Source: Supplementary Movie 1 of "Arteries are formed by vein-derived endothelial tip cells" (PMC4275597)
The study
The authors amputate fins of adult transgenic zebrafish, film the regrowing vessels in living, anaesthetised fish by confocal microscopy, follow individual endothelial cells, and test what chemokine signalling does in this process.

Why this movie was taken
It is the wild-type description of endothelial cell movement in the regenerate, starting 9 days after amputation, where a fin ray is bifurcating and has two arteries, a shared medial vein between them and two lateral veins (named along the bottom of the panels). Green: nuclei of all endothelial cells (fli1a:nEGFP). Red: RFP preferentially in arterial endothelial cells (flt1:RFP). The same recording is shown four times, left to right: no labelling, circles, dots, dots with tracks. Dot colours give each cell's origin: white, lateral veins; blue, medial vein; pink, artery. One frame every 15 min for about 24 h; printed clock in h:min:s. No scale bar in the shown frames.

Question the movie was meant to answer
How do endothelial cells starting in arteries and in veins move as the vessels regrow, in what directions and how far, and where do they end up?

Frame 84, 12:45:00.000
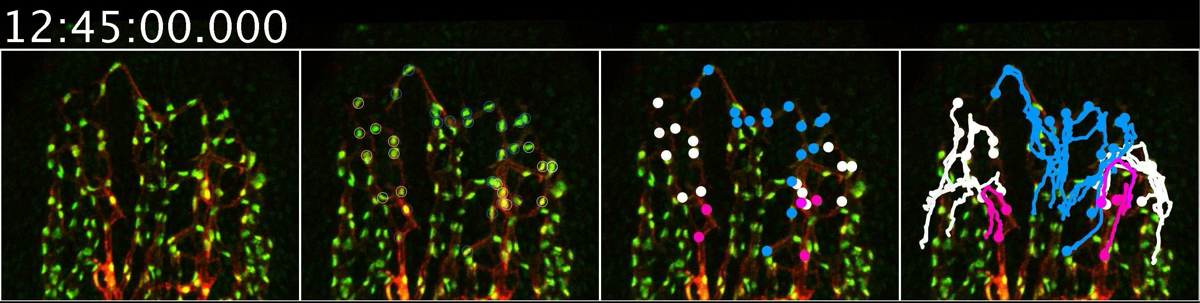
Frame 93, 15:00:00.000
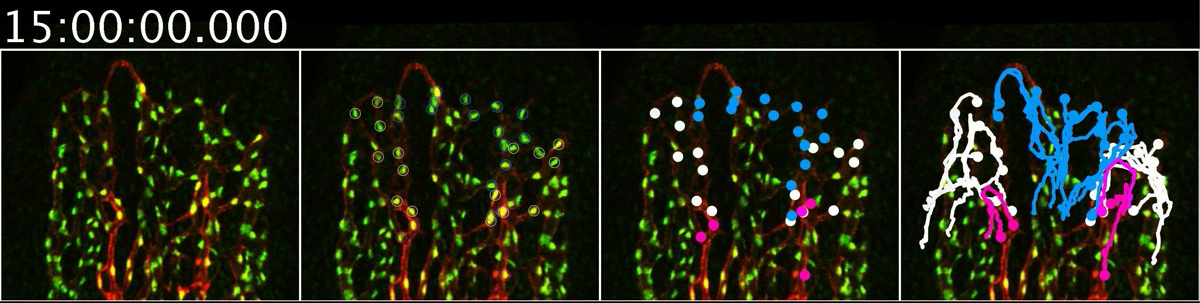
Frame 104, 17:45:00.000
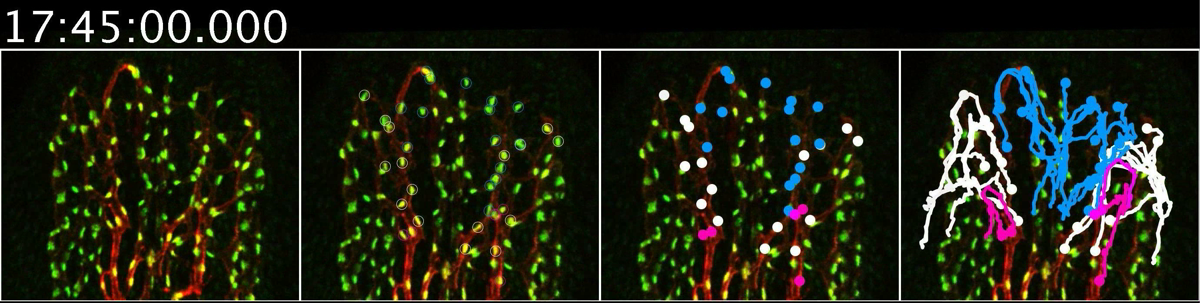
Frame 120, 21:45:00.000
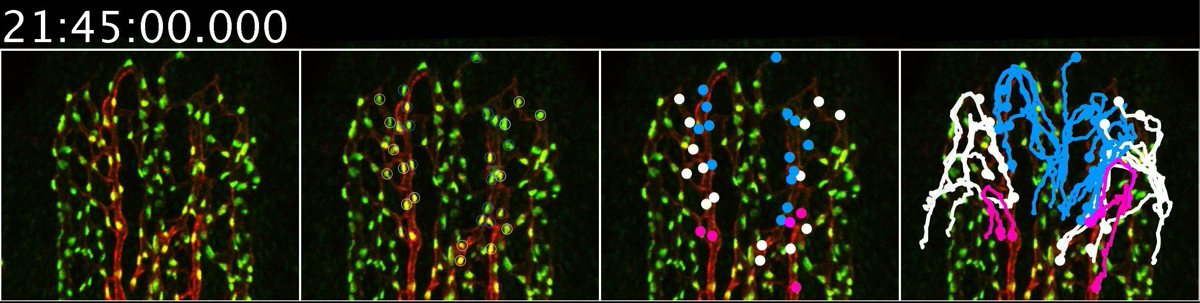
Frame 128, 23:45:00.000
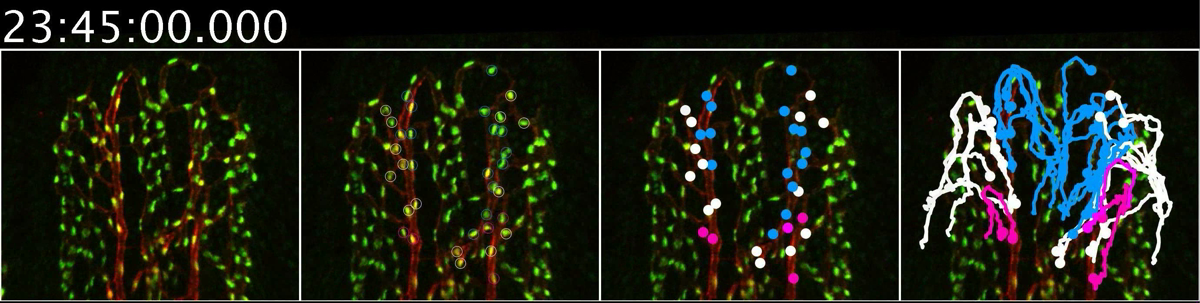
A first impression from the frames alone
The right arterial network gains a prominent oblique branch toward the ray's midline, so its supply may be rerouted. Seen: from about 14:00, and clearly by 15:30-17:45, an oblique RFP-positive strand carrying RFP-overlapping nuclei descends from the right junction toward the midline. Tracked lateral-vein cells, and later a medial-vein cell, migrate proximally along it instead of down the original right trunk. Lateral-vein cells thus pass their own artery and end near the medial base. The left artery forms one nearly straight trunk over the same period. The strand appears to run toward the medial limb of the V-shaped RFP pattern that leaves the left artery's base at 0 h. Inference: the ray may be shifting its arterial branch point so that the right side is fed from a shared or left trunk, or it may be building a temporary shunt. The background mentions two arteries but no cross-connection, and lengthening of existing arteries does not predict one.

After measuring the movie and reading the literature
A regrowing fin artery builds a sloping side branch
In one regrowing zebrafish fin ray, the right artery sent out a thin side projection that cells from a vein then entered, and it merged with an older thin branch into a strong sloping vessel toward the midline, but the original artery stayed bright and no change in blood supply was tested.

Depth and blood flow, the two tests that a rerouting claim needs, cannot be made from this projected movie, and no second wild-type fish is available. What follows concerns one ray.

The sloping arterial vessel is real. The red-dominant area in its region averages 0.028 at 9:45-13:15 and 0.142 at 18:00-21:30, with non-overlapping ranges at all nine threshold settings tried. Two neighbouring regions stay near zero from 13:45, and estimated drift is small.

Frame-by-frame viewing shows how it forms. At about 13:00 a thin red process with no nucleus inside leaves the right artery toward the midline. By 15:00 it reaches beside a medial-vein nucleus. A tracked lateral-vein cell then enters its root, and a second follows. At about 16:30-17:00 it merges with an older thin branch below it. The vessel is thus partly new and partly older; the first reader's timing was right, and my initial view that it was simply pre-existing was too strong.

The claim that cells take this route instead of the original trunk does not hold. Of four white dots near the junction, two enter the strand, one descends the trunk and one stays beside the trunk. The leaders on the two routes cover 43 and 42 pixels in the same 3.75 hours. Strand cells stall halfway and do not reach the medial base. The trunk stays bright, which speaks against replacement within the filmed day.

Whether the strand joins the left artery is open. In projection it approaches the left artery's red medial limb, and the weakest link brightens after 18 hours. But the medial vein lies in the same place, and most of those values are below the local 75th percentile.

The simplest account is an artery-vein cross-branch of the remodelling plexus, built as vein-derived cells migrate back into arterial paths. That migration is the source paper's main finding. Its schematics draw such rungs, and Fig. 2 and Supplementary Fig. 3 show this strand unlabelled. The one mutant fish has arterial cross-branches from the start but no equivalent event. Branch choice and migration against flow are known elsewhere; neither flow nor any other cause was tested here.

What is left as new is small: the order of assembly of one cross-branch, process first and vein-derived cells about two hours later. The larger reading, a link between sister arteries that moves their branch point, is not excluded. The depth stack and flow imaging over following days in several rays would settle it.

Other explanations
(a) Interarterial link between right trunk and the left artery's medial limb, moving the branch point: about 13%. For: projected continuity from about 18 h. Against: single projection over the medial vein; link values mostly below local 75th percentile; tracked cells stall short; right trunk not weakened.
(b) Replacement of the right trunk as supply within the movie: under 5%; trunk stays bright and still receives 1 of 4 white dots. Later days unknown.
(c) Temporary arteriovenous shunt beyond a normal rung: about 5%; cannot be separated from the best explanation without flow.
(d) Drift, focus or display artefact: about 2%; small drift, flat late controls, threshold-robust rise, nuclei entering. Some depth shift into the projection cannot be excluded.

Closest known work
Nearest: PMC4275597 (opened, source). Same recording, same backward migration into arterial vessels, rungs drawn. Left as new: only the frame-by-frame assembly of this one strand (process first, cells later, merging with an older limb).
PMC10867005 (opened, passages): fin regenerates form an anastomotic bridge and plexus that remodel into arteries and veins; no single-cell account of a cross-branch in the passages read.
PMC4401640 (opened, passages): polarity against flow, high-flow segments stabilised and low-flow ones lost; not fins.
PMC6294260 (opened, passages): upstream migration of venous cells into intersegmental vessels of embryos; opposite fate.
PMC7909651 (opened, passages): model of cells choosing between two branches against flow; similar to the split only in idea.

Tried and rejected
My first reading, a purely pre-existing branch, was rejected after every frame from 12:15 to 17:00 showed a new process from about 13:00. Minimal-cost path jumped between branches and its left-trunk columns missed the trunk; replaced. A handover from a lower transverse branch was dropped: the lower-right box fell and rose (0.25, 0.09, 0.24, 0.02 at 12:15, 16:15, 18:15, 23:45) at the field edge. Path continuity kept as suggestive only. Mutant as negative control rejected: one fish, different starting anatomy. A suspected changing offset between panels was tested: it is constant.

